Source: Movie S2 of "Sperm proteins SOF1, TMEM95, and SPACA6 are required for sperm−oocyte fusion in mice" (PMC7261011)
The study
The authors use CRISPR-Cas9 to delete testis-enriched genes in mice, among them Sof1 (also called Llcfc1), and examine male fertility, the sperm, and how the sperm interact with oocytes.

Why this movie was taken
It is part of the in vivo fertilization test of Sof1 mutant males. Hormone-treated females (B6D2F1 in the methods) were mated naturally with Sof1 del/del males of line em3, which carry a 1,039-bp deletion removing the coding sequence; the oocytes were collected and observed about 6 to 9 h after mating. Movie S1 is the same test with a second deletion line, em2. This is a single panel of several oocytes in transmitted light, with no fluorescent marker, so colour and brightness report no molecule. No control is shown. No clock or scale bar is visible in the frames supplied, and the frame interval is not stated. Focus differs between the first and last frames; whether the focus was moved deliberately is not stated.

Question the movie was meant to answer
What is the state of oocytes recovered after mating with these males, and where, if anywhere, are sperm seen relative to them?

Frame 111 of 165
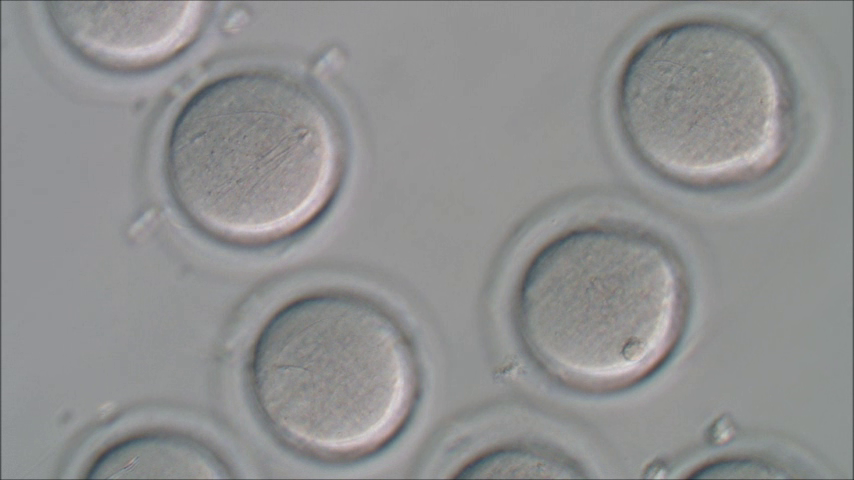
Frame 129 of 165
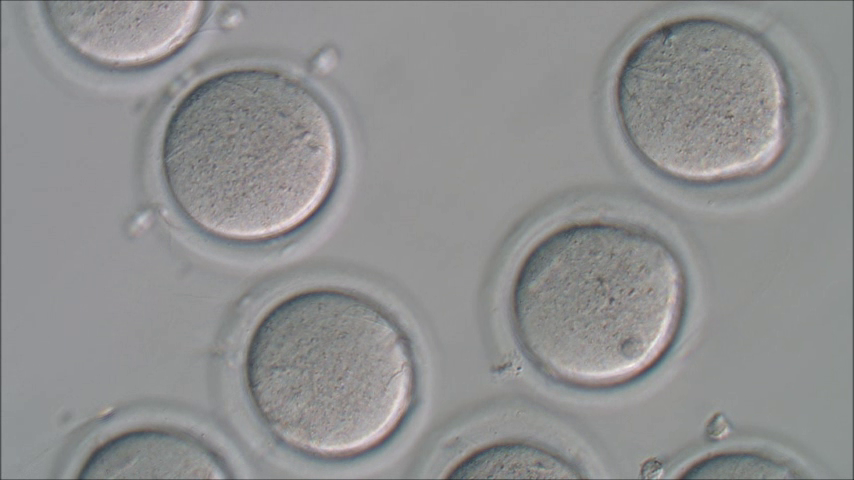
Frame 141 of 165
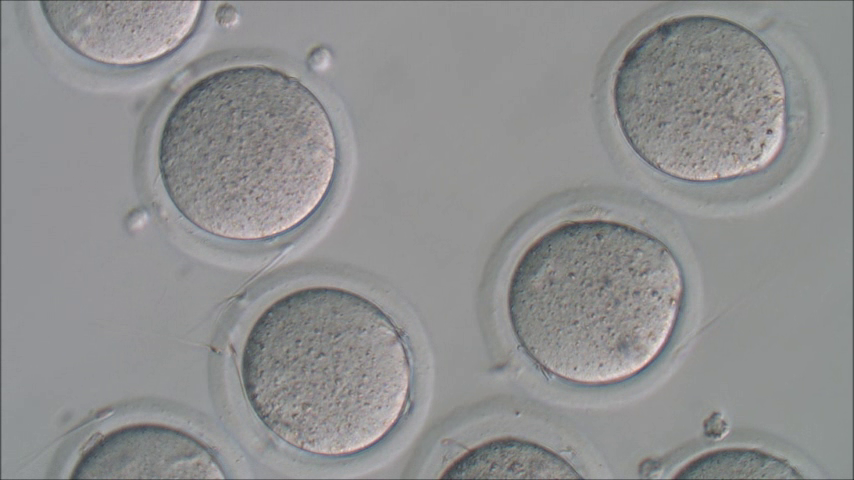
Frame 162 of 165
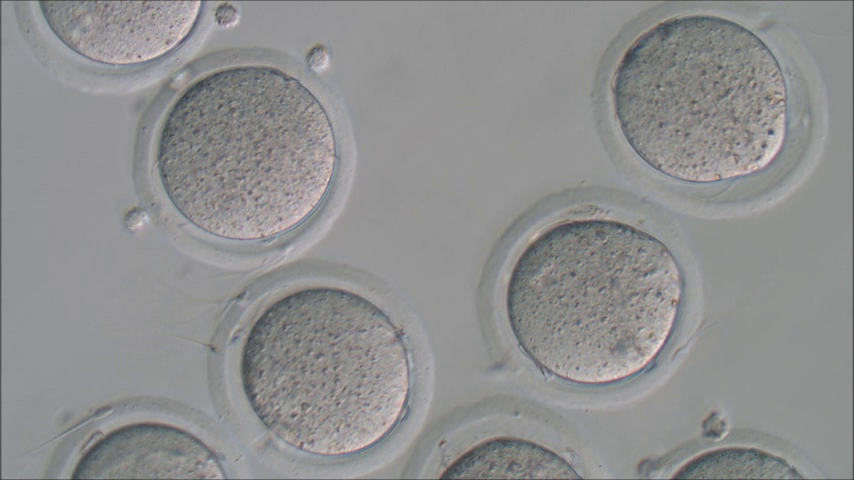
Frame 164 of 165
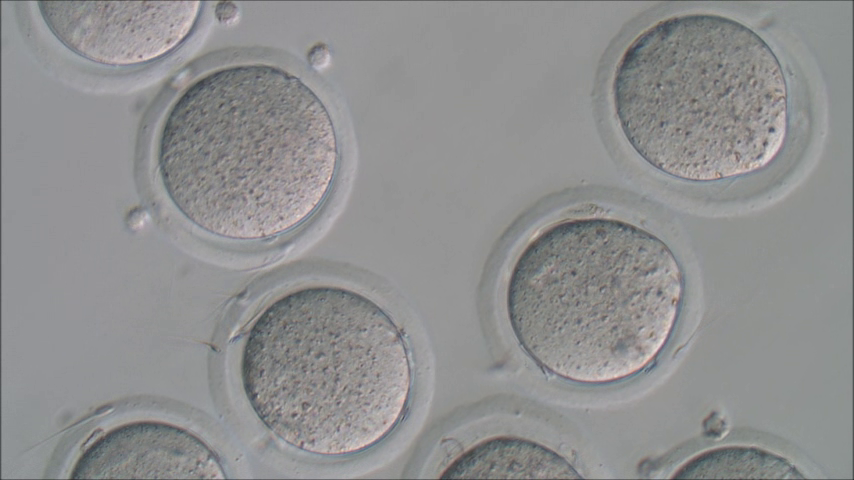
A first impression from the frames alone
A dark body travels along the oolemma instead of staying at one site. Seen: a dark smudge appears beside the oolemma by about frame 150. It lies lower along the margin at 154, 159 and 162, then pauses by 164. The egg outline, granules and anchored outer sperm change little. Inference: this is probably a live Sof1-mutant sperm head gliding under the zona. Free gliding would suggest weak or transient membrane adhesion, whereas sperm in the upper-left egg keep their heads in one place. If gliding sperm are common, the mutation may also weaken stable docking, and not only block fusion after firm binding. One event cannot establish this, and no tail is resolved.

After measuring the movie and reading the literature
A mutant sperm creeps along beneath the zona
In one egg recovered after mating with a male lacking Sof1, one sperm apparently trapped under the egg's coat moves in stops and starts along the egg surface, which resembles the hopping already described for mouse sperm in this space and does not show that the mutation weakens attachment.

What cannot be tested comes first. There is no fusion-competent control movie, no clock, no scale and no z-stack. No claim about what SOF1 does to docking can be tested here. What remains is one event, in one oocyte of one movie.

That event is real. Near the end, a dark body in the gap between the egg membrane and the zona moves clockwise along the lower-right margin. Tracked without any limit on place or direction, the darkest point of the gap followed one path in 18 of 18 unique frames, from 7° to about 47°, some 59 pixels. The egg and the anchored outer sperm shifted by a pixel or less, and sharpness was level for most of this time. The site occupied at 153-157 is empty afterwards. From frame 160 the body has the outline of a sperm head with a short tail or neck. The body is weak at frame 147, so two sperm could share the first part of the path, and a narrower tracker lost it in 9 of 23 frames.

The motion is stop-and-go. Another streak in the same gap holds its place over frames 75-92. In three of four other movies perivitelline heads shift or pivot, by eye. In the one Sof1 IVF egg examined they stay put. No second long run was found, though none was searched for by tracking.

The source paper shows Sof1-null sperm accumulating under the zona after IVF and after mating, with no fertilized eggs in line em3. It reports no overt motility defect and normal numbers bound to zona-free eggs, 9.0 against 7.6. In the passages read it does not describe movement in this space.

The nearest published work, PMC12894720, filmed sperm in this space. In unfertilized eggs the head lies parallel to the membrane and progresses in small hops, and sperm that fail to fertilize may move or pivot on the membrane. The event here resembles that. One statement there cuts the other way: heads in unfertilized eggs consistently adhere, and sliding belongs to fertilized eggs. If this sperm were truly swimming free, that would be unusual. The pauses suggest hops, but adhesion was not measured.

My conclusion is that the observation holds and the body is very probably a live sperm. The behaviour is one mutant example of a known kind, and a link to weak docking is unsupported. Comparing dwell times of labelled Sof1-null, Izumo1-null and wild-type sperm before fusion in zona-intact eggs would test it.

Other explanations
1) Free swimming through weak adhesion (Sof1 effect), about 8%. For: PMC12894720 says heads in unfertilized oocytes consistently adhere, while sliding and free swimming belong to fertilized ones, so true free gliding in this unfertilized egg would be unusual. Against: there are pauses, the travel is compatible with hops, and zona-free binding is 9.0 ± 4.4 KO against 7.6 ± 3.4 control. Bound counts cannot exclude short dwell times. 2) Two sperm, one at 144-145 and another later, about 15%. For: weak frame 147 and an 11° step. Against: it is still the darkest point on a consistent path. The 25-47° run would remain. 3) Focus sweep over static heads, about 4%. Against: flat sharpness over 144-161 and an empty vacated site. 4) Sperm above, below or outside the zona projected on the gap, about 5%. Against: it follows the oolemma for 40°; not excluded without a z-stack. 5) Polar-body debris or drift, about 3%. Against: head and tail outline, and neighbours stay still.

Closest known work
PMC12894720 (opened, passages; EMBO Rep 2025): nearest. Live imaging of sperm in the perivitelline space, 57 fertilized oocytes with 138 sperm and 14 unfertilized with 46. Same: a head hopping, moving or pivoting on the oolemma in unfertilized oocytes; gliding and free swimming in fertilized ones. Differs: no Sof1 mutant was seen in the passages read, and heads in unfertilized oocytes are said to adhere consistently. Left as new: only one Sof1-null, in vivo mated example. PMC7295574 (opened, passages): Tmem95-null sperm accumulate there with normal zona-free binding; its Video 1 is a fixed egg. PMC9040664 (opened, passages): cites Inoue 2011 (PMC3250175, not opened), whose title says perivitelline sperm can fertilize other eggs. Abstracts only: PMC8790511, PMC9437168, PMC7093486.

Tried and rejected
A first circle fit locked partly onto the zona and was discarded. The narrow-offset tracker jumped to other marks in 9 of 23 frames. The next version limited the search to clockwise steps, which could bias the result, so it was rerun without limits and from other starting places, and the path held. Trackers started at 55-85° with symmetric or backward windows ran back toward or onto the body or other faint marks and are not independent nulls. Temporal-SD maps of S1, S3 and S5 were dominated by cytoplasm, stage and focus motion and could not count moving sperm. Speed and the fraction of gliding sperm could not be estimated. My earlier draft compared the event only with fertilized eggs; the further reading supplied the closer match.

